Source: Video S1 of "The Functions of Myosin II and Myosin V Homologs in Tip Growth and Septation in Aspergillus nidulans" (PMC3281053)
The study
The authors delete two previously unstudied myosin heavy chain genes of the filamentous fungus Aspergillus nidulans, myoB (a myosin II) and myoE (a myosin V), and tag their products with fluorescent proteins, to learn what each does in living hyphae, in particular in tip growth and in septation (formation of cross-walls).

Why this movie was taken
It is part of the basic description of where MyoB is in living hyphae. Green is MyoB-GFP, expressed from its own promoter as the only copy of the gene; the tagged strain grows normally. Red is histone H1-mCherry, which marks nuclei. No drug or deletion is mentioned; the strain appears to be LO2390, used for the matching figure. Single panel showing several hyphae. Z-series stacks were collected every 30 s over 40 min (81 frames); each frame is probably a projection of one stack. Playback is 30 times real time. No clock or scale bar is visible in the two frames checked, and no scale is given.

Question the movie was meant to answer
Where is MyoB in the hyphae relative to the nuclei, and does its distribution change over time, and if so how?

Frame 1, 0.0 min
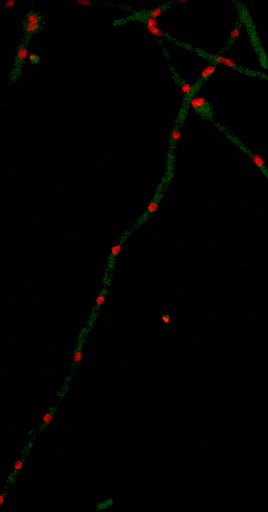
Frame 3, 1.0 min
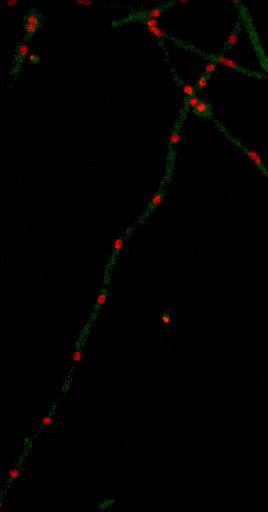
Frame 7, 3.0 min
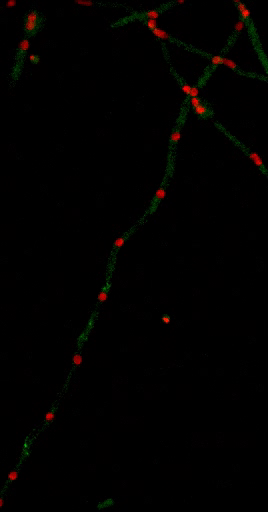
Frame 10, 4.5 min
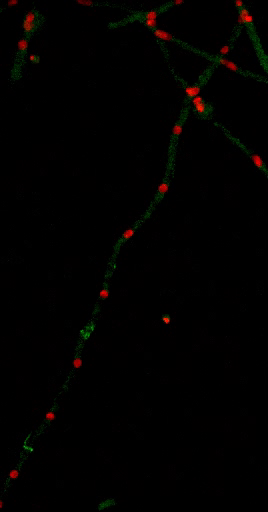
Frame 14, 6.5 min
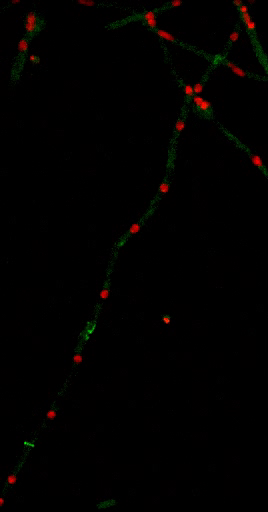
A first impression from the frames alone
Dispersed MyoB falls during ring building and recovers during ring closure, only in the septating hypha. Frames: cytoplasmic MyoB along the long hypha is clear at 0 min, almost dark around 14-22 min when the rings are brightest, and visible again from about 27 min as the rings shrink. The thin ring-free hypha beside it mainly keeps dimming. Bleaching or focus drift alone should not make one hypha recover while its neighbour fades. Inference: rings draw on a finite MyoB pool that is recycled within about 20 min. If so, pool size could limit how many septa a hypha builds at once and when the last one can start.

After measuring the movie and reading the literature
Rings take up cytoplasmic myosin, then it returns
In one fungal filament that builds four cross-wall rings, the myosin II spread through the cytoplasm falls to roughly a fifth of its starting level (about half, if the display hides dim signal) as the rings form and rises again as they close, while eight neighbouring ring-free regions show nothing of that size.

First the limits. This is one hypha in one compressed movie. Nobody followed labelled molecules, changed MyoB level, or imaged an inert cytosolic GFP, and the only other MyoB movie shows no cytoplasm.

Myosin II drives the ring that closes a cross-wall, and an Aspergillus hypha can build several rings in one cytoplasm. The first reader saw dispersed MyoB fade and come back. That is real: 5 of 5 stretches of the septating hypha fell to 0.11-0.28 of their start and rose 2.1- to 6.7-fold, while 0 of 8 ring-free regions did so. Two of the eight recovered by about 20%. Clipping of dim signal exaggerates the depth; with an assumed offset the minima are 0.23-0.54. Nuclear red in the same hypha was steady, which argues against focus.

Cytoplasm and rings also change in opposition, step by step. In 1.5-min blocks the correlation of changes is -0.83 with slope -1.03, and none of 25 time shifts does as well; with 2.5-min blocks one of 14 does. Ring-free controls reach only -0.26 at 1.5 min, though up to -0.56 in coarse blocks. Uptake into rings and later return is the best account, at about 80%.

Three results limit it. The total is not shown to be conserved: depending on which control corrects bleaching, it ends at 0.58 to 1.96 of its start. The cytoplasm beside the late ring half-recovered at 28.5-30 min while that ring was still at its peak, so it was not refilled by that ring; MyoB from the three earlier rings, by then at about 0.3 of maximum, or new synthesis must have done it. And the idea that pool size limits ring number or the last start is not supported: the one late ring began in depleted cytoplasm, yet grew as large as the others and about as fast, perhaps helped by an abandoned site nearby.

The source paper reports strings forming rings and leaving them, and Figure 2A shows this hypha nearly dark at 19 min without comment; the text read, Figure 3, Figure S2 and Table S1 add no measurement. In Neurospora, MYO-2 filaments move from a recent septum to the next site and reuse is proposed; in fission yeast, closing rings shed Myo2. What remains new is a measured fall and return of dispersed MyoB in one hypha with four rings, and a hint, from one late ring, that rings share it.

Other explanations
1. Bleaching alone (<2%). Most ring-free controls dim, but bleaching cannot reverse; the hypha rises 2.1-6.7-fold.
2. Focus or drift (about 3%). For: two ring-free regions wobble by about 20%. Against: red in the same hypha is flat.
3. Display clipping or rescaling (about 2% as sole cause). For: black clipped, rings saturated. Against: dip survives added offsets; neighbours do not share it.
4. Loss of MyoB plus new synthesis timed by the cell cycle (about 10%). For: r3 flanks recover before r3 sheds; with the mean control the total rises from 52k to 68k between 15 and 30 min; with three fast-bleaching controls the final total is 1.6-1.96 of the start. Against: block-by-block opposition with slope about -1.
5. Dispersed MyoB changing form without moving to rings (about 3%). Brighter filaments should raise a maximum projection.

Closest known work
Nearest opened: PMC4011870, Neurospora. Same: MYO-2-GFP filaments leave a recent septum for the next site, aborted rings are reused nearby, and partial reuse of leftovers is proposed. Differs: no drop and return of dispersed myosin measured in the passages read.
PMC3281053 (source, opened): strings leave the closing ring; no pool measured.
PMC7710916 (opened, passages): review; cites about 5,000 myosin II molecules at the fission yeast division site and near-complete Myo1 localization at the budding yeast site before anaphase. One ring per cell.
PMC11433389 (opened, passages): fission yeast rings, including Myo2, shed material late in constriction.
PMC5077295 (opened, passages): rings expel actomyosin bundles; cytosolic replenishment only suggested.
PMC5584170 (opened, passages): turnover in contracting rings.
Leads from memory, unread: Wu and Pollard 2005; Calvert 2011.
Left as new: a measured dip and return of dispersed MyoB in one hypha with four rings.

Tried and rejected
Local release by the nearest ring: rejected as sole source for r3's flanks, which recover before r3 sheds. A strict conserved total: not established, as it varies with the bleaching control. Level correlations (about -0.97) share slow trends, so block changes with time shifts are used instead. Twelve-pixel bins: too noisy, and two bins beside r2 recovered as early as 14.5-17 min and only weakly. Half-recovery of the r2-r3 stretch is poorly fixed (23-31.5 min). Unequal MyoB between final compartments (r1-r2 at 1.08, r2-r3 at 0.57 of start) is dropped as a claim: one hypha, clipped signal. Video S2 cannot test cytoplasm. The left debris bleaches much faster than hyphae and was not used for correction.

